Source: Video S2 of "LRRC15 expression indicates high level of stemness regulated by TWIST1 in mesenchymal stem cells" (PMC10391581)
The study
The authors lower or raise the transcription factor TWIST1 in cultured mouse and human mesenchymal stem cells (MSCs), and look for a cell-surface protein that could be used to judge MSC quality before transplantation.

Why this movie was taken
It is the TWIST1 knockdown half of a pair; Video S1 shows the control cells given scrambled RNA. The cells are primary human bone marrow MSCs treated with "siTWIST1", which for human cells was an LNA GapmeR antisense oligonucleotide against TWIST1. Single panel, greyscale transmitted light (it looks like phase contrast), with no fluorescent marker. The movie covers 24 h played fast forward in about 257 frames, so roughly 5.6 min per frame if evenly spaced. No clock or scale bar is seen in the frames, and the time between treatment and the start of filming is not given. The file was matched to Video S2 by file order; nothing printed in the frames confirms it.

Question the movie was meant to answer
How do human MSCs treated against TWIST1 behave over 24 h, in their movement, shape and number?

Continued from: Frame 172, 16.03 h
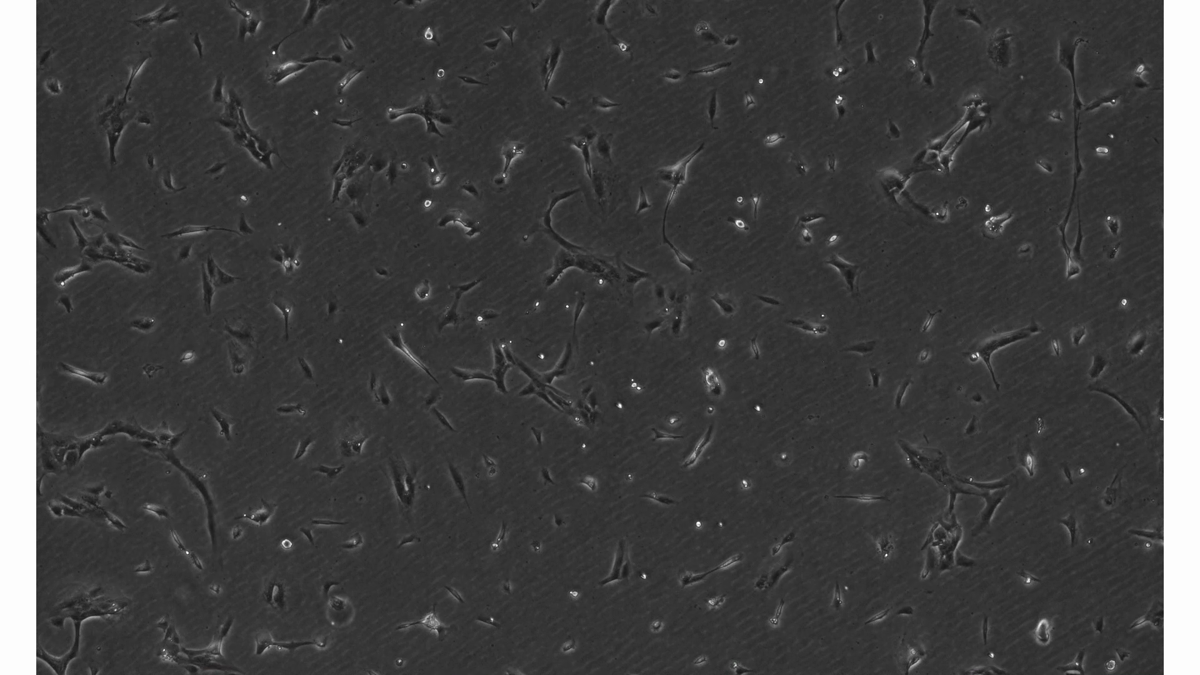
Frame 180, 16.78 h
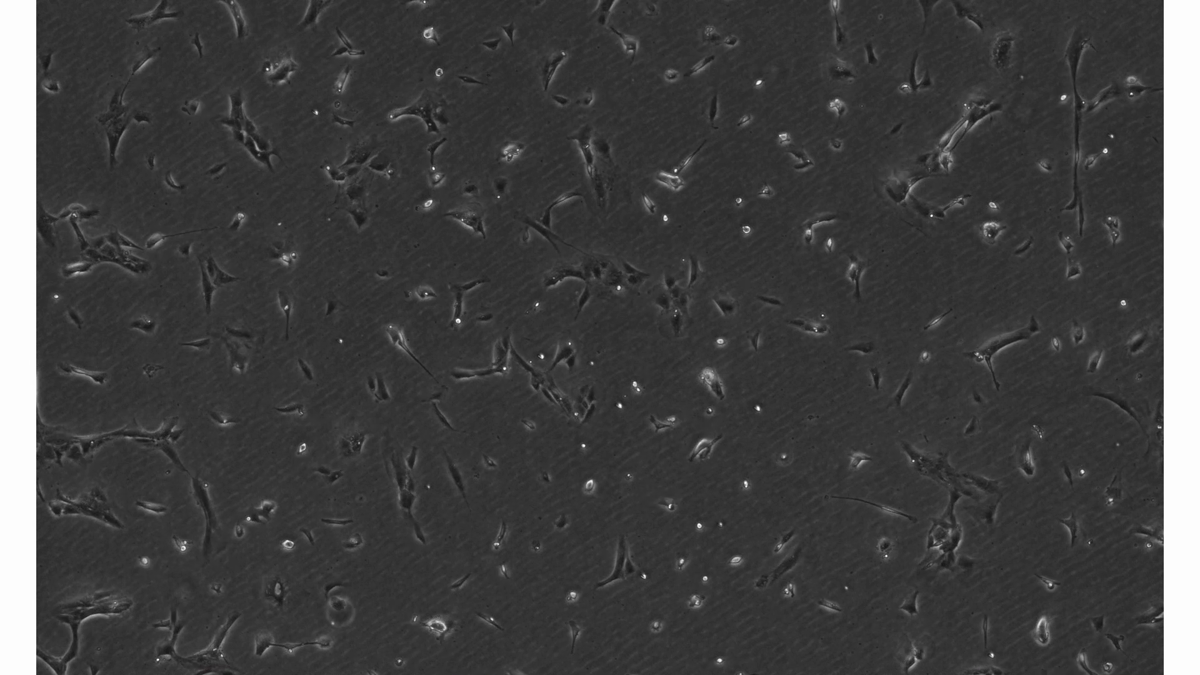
The treated cells lose several stretched links within an hour, and how they recoil shows that tension was still stored in them. In the close-up, the bundle's long tether holds at 16.31 h but has parted near the bundle by 16.41 h. Most of the thread stays with the lower cell. It draws in, bright-tipped, over the next quarter of an hour and becomes a short upright spindle on the branched chain. The rapid break followed by slower shortening fits elastic recoil, then myosin II contraction of a trailing tail. The bundle, freed from that load, becomes stubby and bright-edged.

The curved upper arm of the same chain also loses its layout, leaving a straight, thin link at 16.78 h. A flat, pointed cell nearby abruptly contracts by 16.31 h into a bright-headed, tailed form, probably losing some adhesions. Farther right, the two tails release the angular cell they had held.

No division is clear. Spread spindles have fallen to about 190 in view, half the starting number, while bright, rounded or drawn-in bodies approach 300. Anchor failures like these, repeated without full re-spreading, are one likely route from one state to the other.

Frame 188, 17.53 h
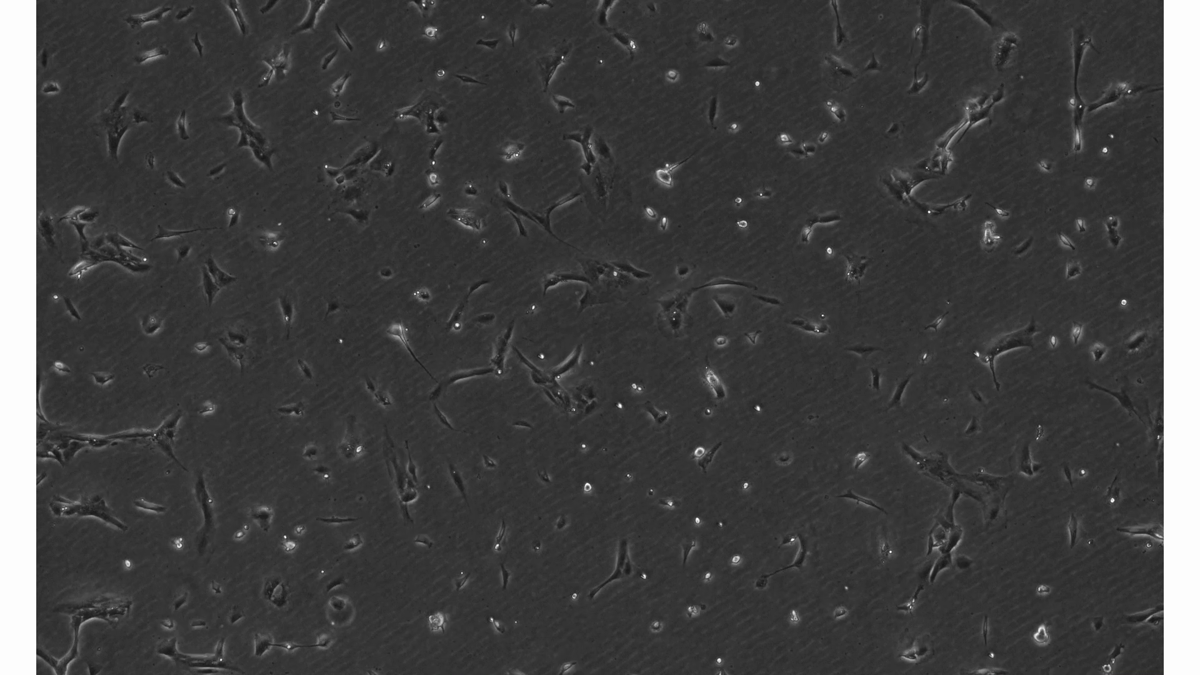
The treated cells keep separating and re-adhering, and short rounding can be reversible, so rounding alone cannot count divisions or deaths. In the close-up, an elongated body above the long chain stretches by about 16.8 h and is two short, bright bodies by about 16.9 h, which stay apart to 17.53 h. Two overlapping cells parting and recoiling seems likelier than cytokinesis, because no rounded mitotic stage precedes the split here. A bright, round cell nearby is replaced by one small, flat cell by 17.06 h, fitting re-spreading without division.

The chain keeps its straight upper edge while its contact with the upright cell below opens. Above, a cell trailing beside a group flattens along its thin process into a spindle, probably as its body follows that anchored protrusion.

At far right, the long vertical strand loses its lower hold and shortens over about half an hour, bright-tipped, as expected of myosin II-driven tail retraction. Individual recovery does not reverse the population trend: spread cell bodies fall from about 190 to 170 in view, and bright, drawn-in ones exceed 300.

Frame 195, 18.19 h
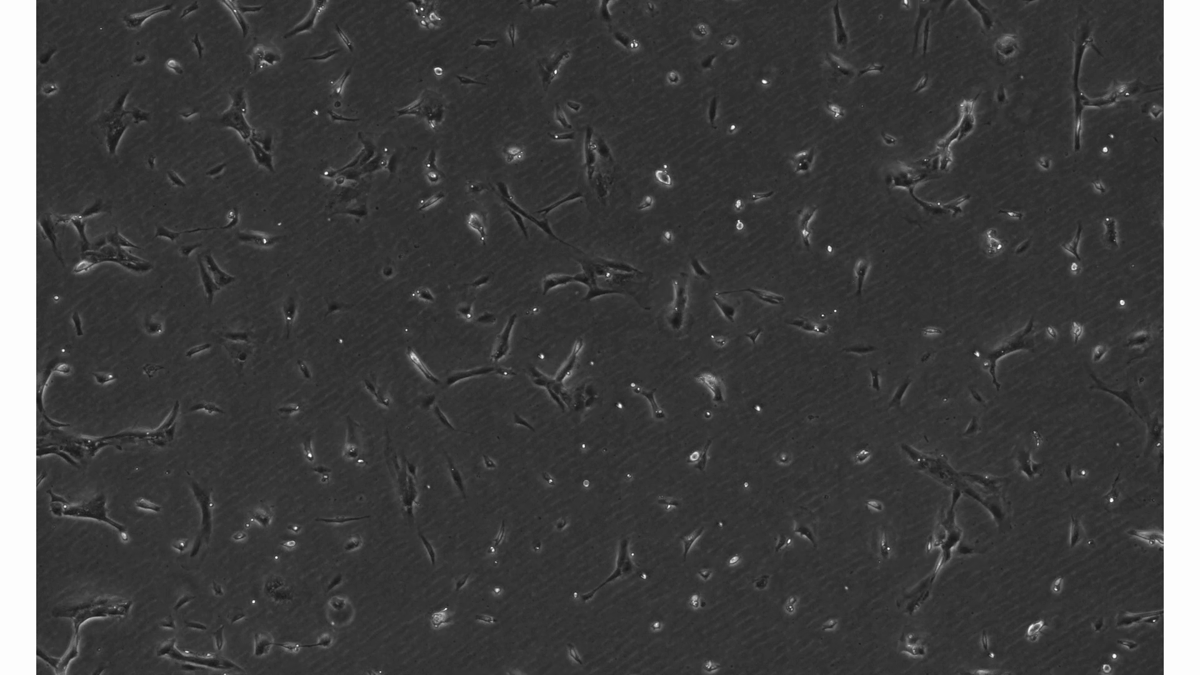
The treated cells turn stretched processes into movement or retraction, depending on which anchor gives way, so rear release and contraction remain effective in spread cells at 18 h. In the close-up, the bright-headed cell left of the arch loses its upper hold by about 17.7 h. Its body slides down its thin process over the next half hour and becomes a short, bright spindle beside the arch, where the anchor held. At upper right, a rounded cell does the reverse: its tail frees its outer end, thickens and shortens, and is almost fully drawn in by 18.19 h, probably under myosin II tension.

A flat cell right of the central group thins its sideways link into a thread by 18.0 h. The thread parts by 18.19 h and the cell narrows into an upright spindle. The central group's lower edge meanwhile spreads and becomes smoothly concave, fitting new anchorage under tension.

No clear division is visible. About 165 spread cell bodies remain in view, well under half the starting number, so these active cells are now a minority beside many bright, rounded ones.

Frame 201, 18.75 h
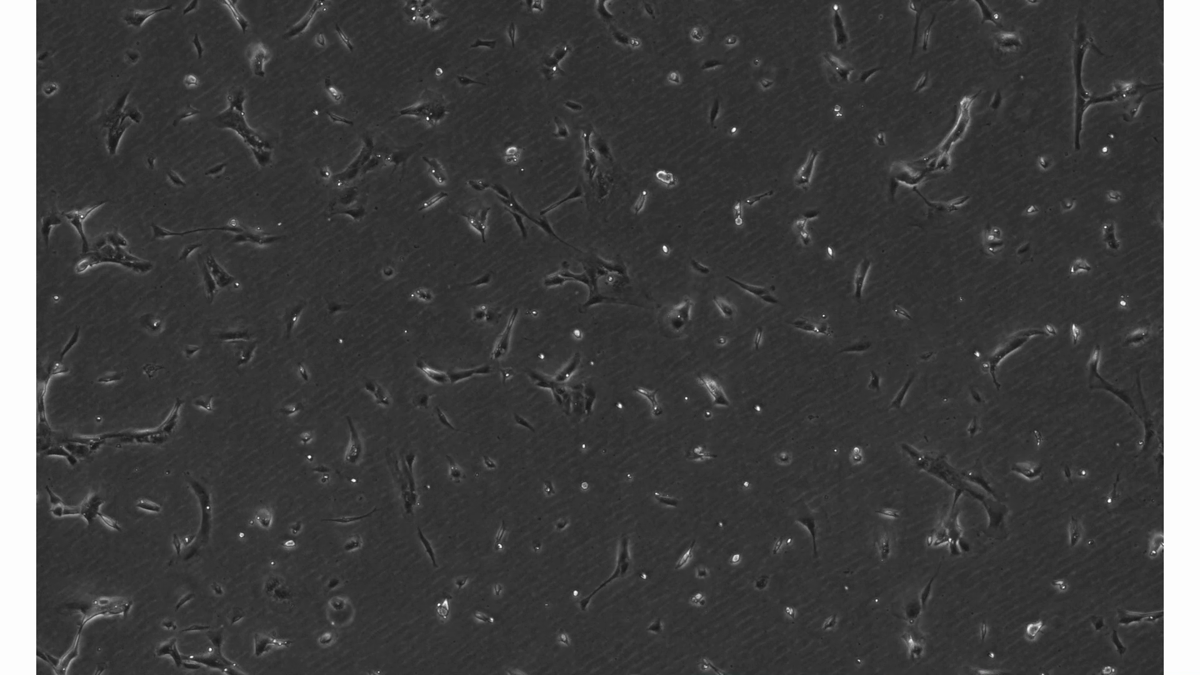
The treated cells that remain spread cycle quickly between stretched and retracted shapes, so they can still build polarity and release it within half an hour. In the close-up, a small cell left of the branched group spreads a broad upper end and draws out a thin tail by about 18.5 h, then begins to shorten. This fits an actin-driven front pulling against a rear adhesion, which myosin II tension then weakens.

The branched group's lower arm parts between 18.38 and 18.47 h. The lowest cell remains separate below, while the group's freed end gathers into a compact, bright-edged cluster, again suggesting stored tension. Farther up, a tall upright cell narrows its upper part while its body collects at the lower end, becoming short by 18.75 h.

Assembly also continues: separate spindles at upper left join into a long strand. The bright cell beside the arch aligns with it. A rounded cell flattens beside its neighbour without clear division. Spread cell bodies nevertheless drop from about 165 to 140 in view within this short interval, so retraction is outpacing re-spreading.

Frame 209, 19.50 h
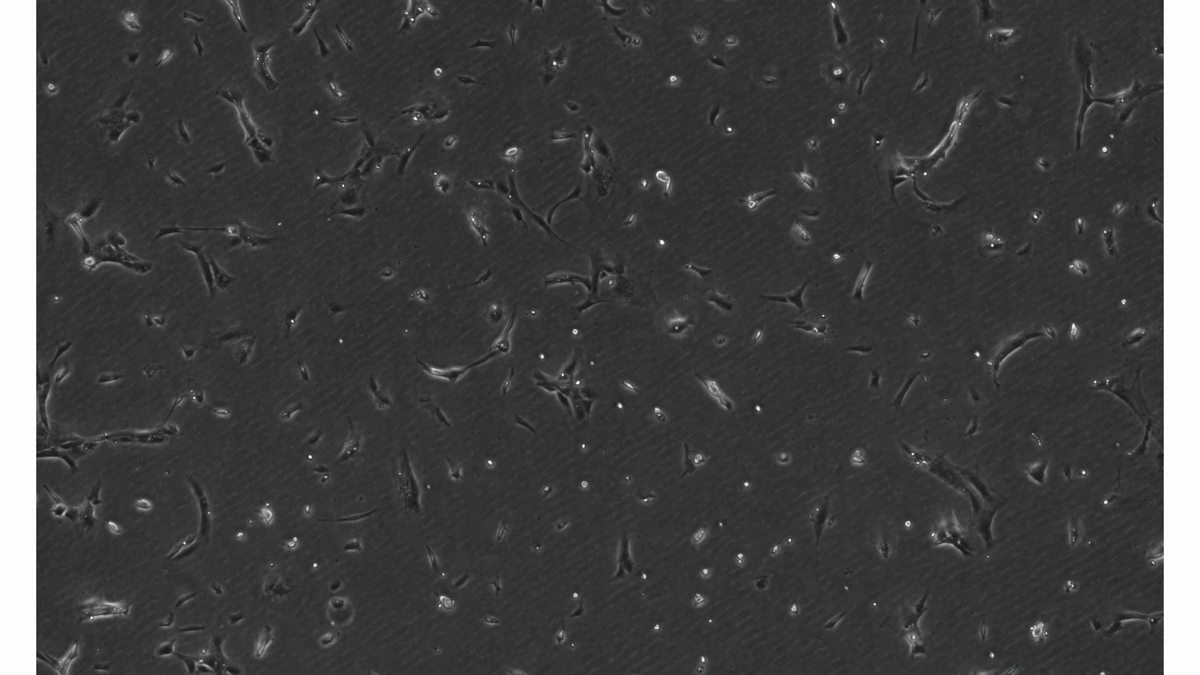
The treated cells can dismantle one contact and build another in under half an hour, so actin protrusion and adhesion assembly still respond quickly in spread cells at 19.5 h. In the close-up, an elongated spindle draws in from 18.84 h and is a pair of small, dark bodies by 19.12 h. From 19.31 h it stretches again and meets a small dark neighbour that also extends, so by 19.41 h they form a three-pointed shape, probably two or more cells in contact rather than one.

Elsewhere, a spindle stretches steadily from 19.03 h, thins in the middle by 19.41 h and parts into two bodies by 19.50 h. No rounding precedes the split, so two overlapping cells pulling apart fits better than cytokinesis. An upright cell near the top retracts into a bright body by 19.03 h and becomes angular again by 19.50 h, so this rounding too was reversible.

Near the middle of the culture, two spindles join into a curved strand, while the forked group at right loses its central arm. No clear division is visible. Spread cell bodies hold near 140 in view, about a third of the starting number.

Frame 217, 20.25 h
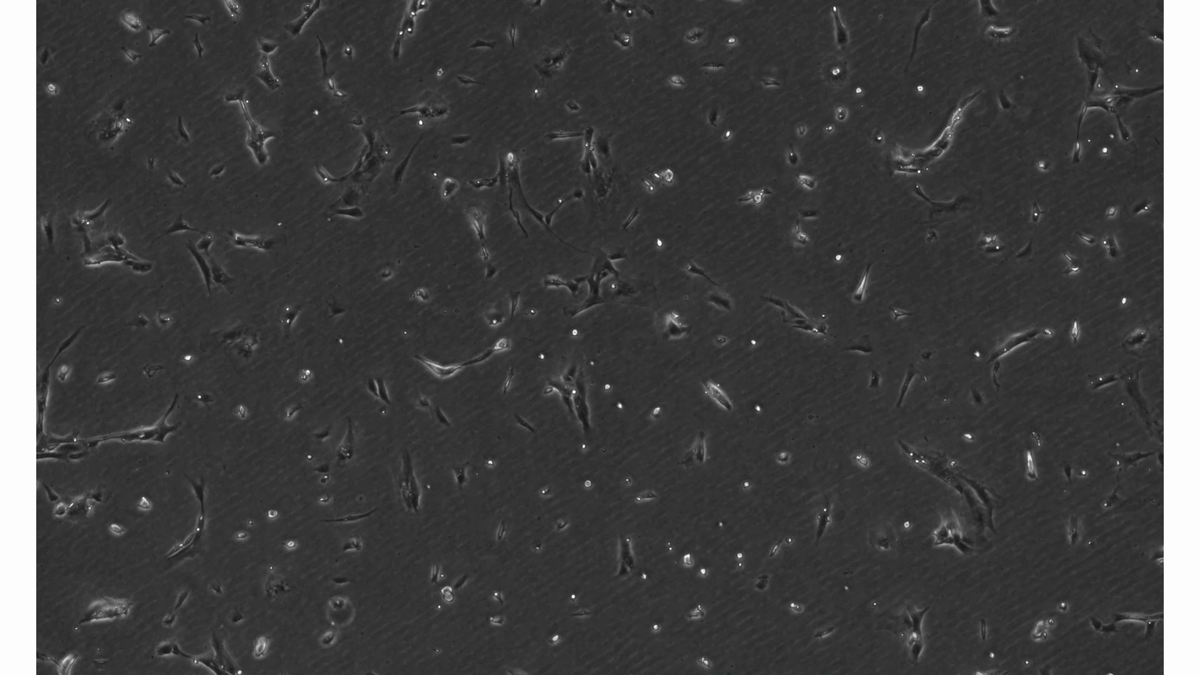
The treated cells lose anchors on several groups at once and then settle onto new axes, so stored tension and quick re-adhesion are still evident at 20 h. In the close-up, the bright-edged band, formerly the ring-like group, keeps its curved lower arm until 19.97 h. By 20.16 h the link has parted: the arm remains spread as a separate curved piece, while the band's freed end gathers into a compact cluster, as expected of myosin II contraction once a contact fails.

The three-pointed shape comes apart by 19.88 h into a thin process and a curved upright body, then forms an oblique strand by 20.25 h, which supports separate neighbouring cells. At upper right, the forked group gains a second lower arm.

In mid-culture, a bright, rounded cell retracts its tail at about 19.9 h and looks two-lobed for a short time, then draws together again by 20.25 h. It had been rounded for about two hours, far longer than the half-hour or so of the clear divisions seen earlier, so retraction of a poorly spread cell fits better than cytokinesis. Spread cell bodies fall from about 140 to 120 in view, against about 300 bright, rounded or drawn-in ones.

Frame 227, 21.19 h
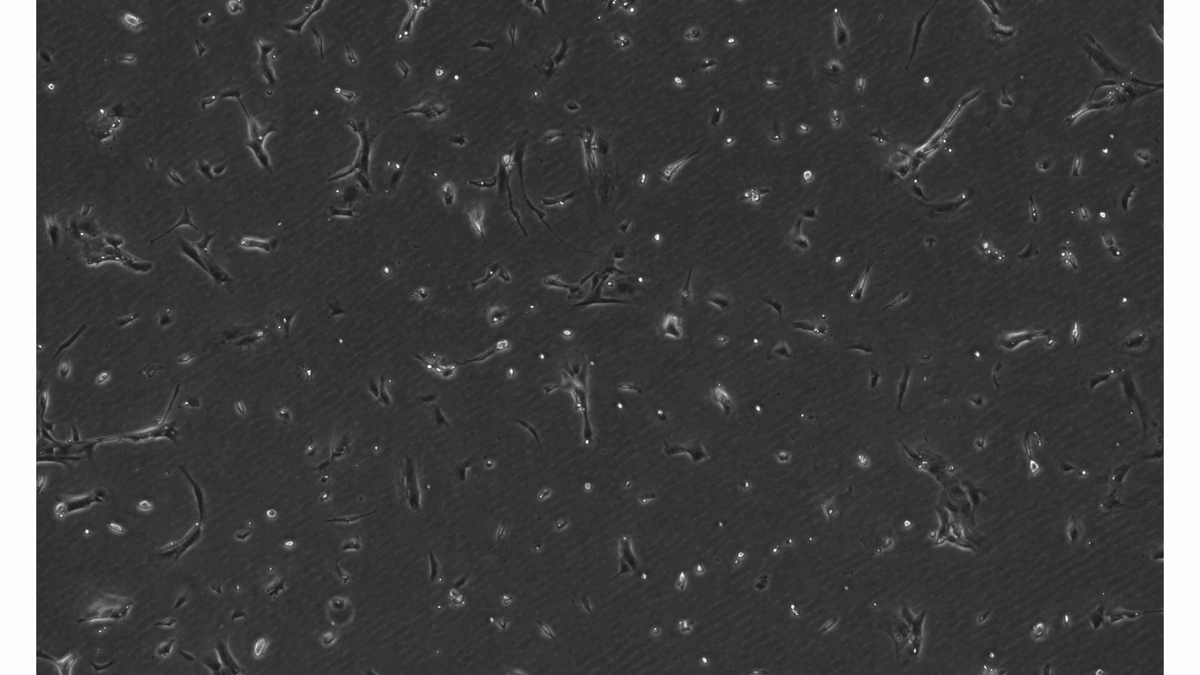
The treated cells that remain spread still recoil when an anchor fails and then quickly rebuild tension, so adhesion turnover and contraction remain effective in them at 21 h. In the close-up, the upper-right group loses its long left arm between 20.25 and 20.44 h and a bright tip gathers against it. Over the next half hour, the group lengthens into a taut, bracket-like column with new short side arms. Fast release followed by slower reshaping fits tether failure, then protrusion and re-anchoring under myosin II tension.

A small, flat three-pointed cell draws out a long tail by about 20.9 h and raises a new point by 21.19 h, while two neighbouring spindles close into one narrow bundle. The group above extends its upper arm sideways, probably by active protrusion.

At far right, the forked group loses its lower arms and narrows to one oblique axis. In mid-culture, the bright cell that had looked two-lobed elongates from about 20.4 h into one tailed spindle, so long rounding did not mean death for this cell. Recoveries like this are too few: spread cell bodies fall from about 120 to 100 in view.

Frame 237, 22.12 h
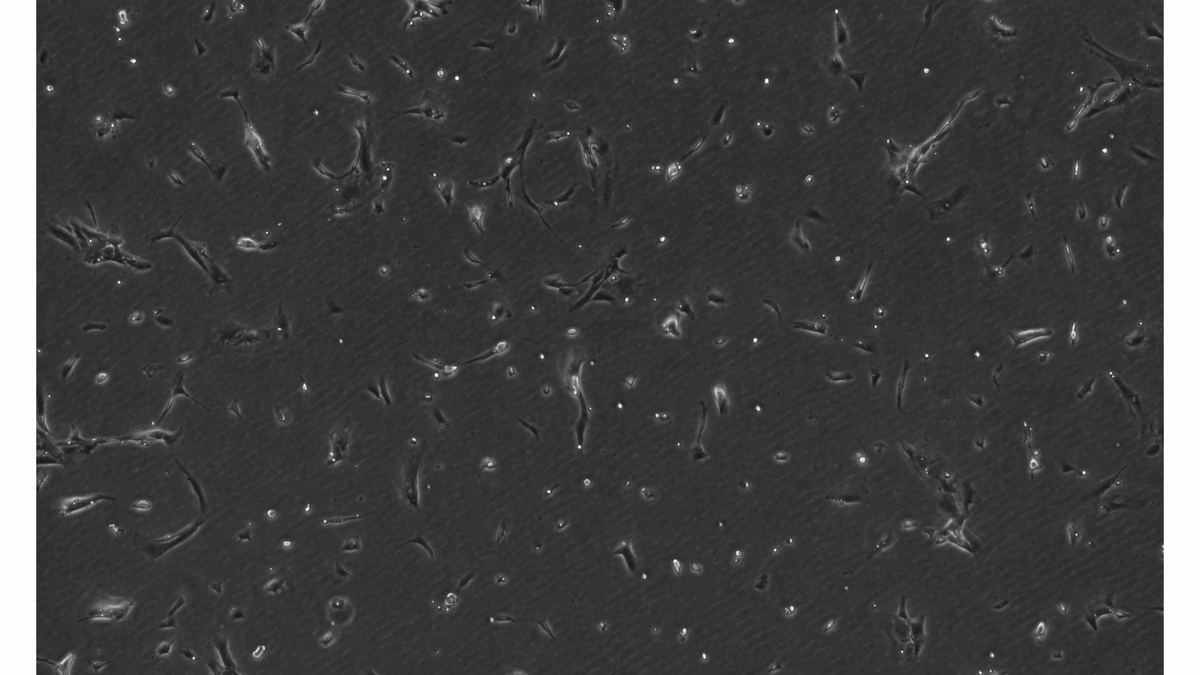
The treated cells that remain spread recruit passing neighbours into shared structures, so front protrusion and new contact formation still work in them at 22 h. In the close-up, the three-pointed cell settles toward the narrow bundle, touches it by 21.94 h and forms one long, forked strand with it by 22.12 h. Below, a small cell reaches the tip of the chain's thin upward arm by about 21.66 h, then spreads into a three-pointed cell braced on two thin legs. Crawling followed by anchoring under myosin II tension fits both better than passive contraction.

The loose cluster to the left draws into roughly parallel spindles by 22.12 h, probably as neighbours align along shared tension. The bent group above straightens into a bright-edged body with one thin tail, suggesting lost side anchors and fewer axes of pull.

In mid-culture, the central group gives up its broad concave edge for an oblique strand, and a flat cell nearby becomes an upright, tailed spindle. No clear division is visible. About 100 spread cell bodies remain in view, little changed over this hour but only a quarter of the starting number.

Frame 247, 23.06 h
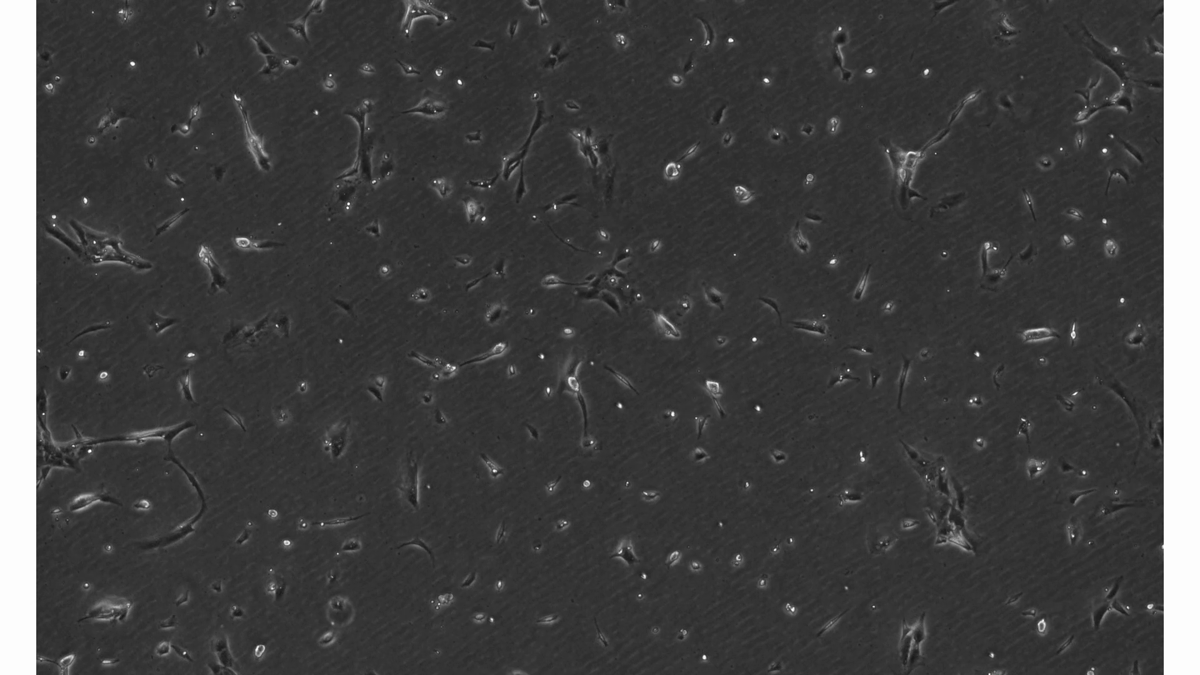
The treated cells that remain spread lose several anchors between about 22.6 and 22.8 h, and each group shortens along its remaining axis, so stored tension and contraction are still evident at 23 h. In the close-up, the forked strand holds until about 22.7 h, then separates by 22.78 h. The small cell stays spread as a spindle, while the bundle's freed end becomes bright and rounded and keeps shortening, as expected of recoil followed by myosin II contraction. The recruitment I described at 22.12 h was therefore brief. The tailed group above loses its tip anchor and the right-hand group its curved side arm in the same interval.

The cell braced on two legs gives them up one at a time, retracting from the chain by 23.06 h. A bright, round cell to its upper left flattens by 22.31 h and probably overlaps its neighbour, without dividing.

Assembly continues: the curved strand at lower left now meets the chain. Spread cell bodies decline a little further, to about 93 in view, and no clear division replaces them.

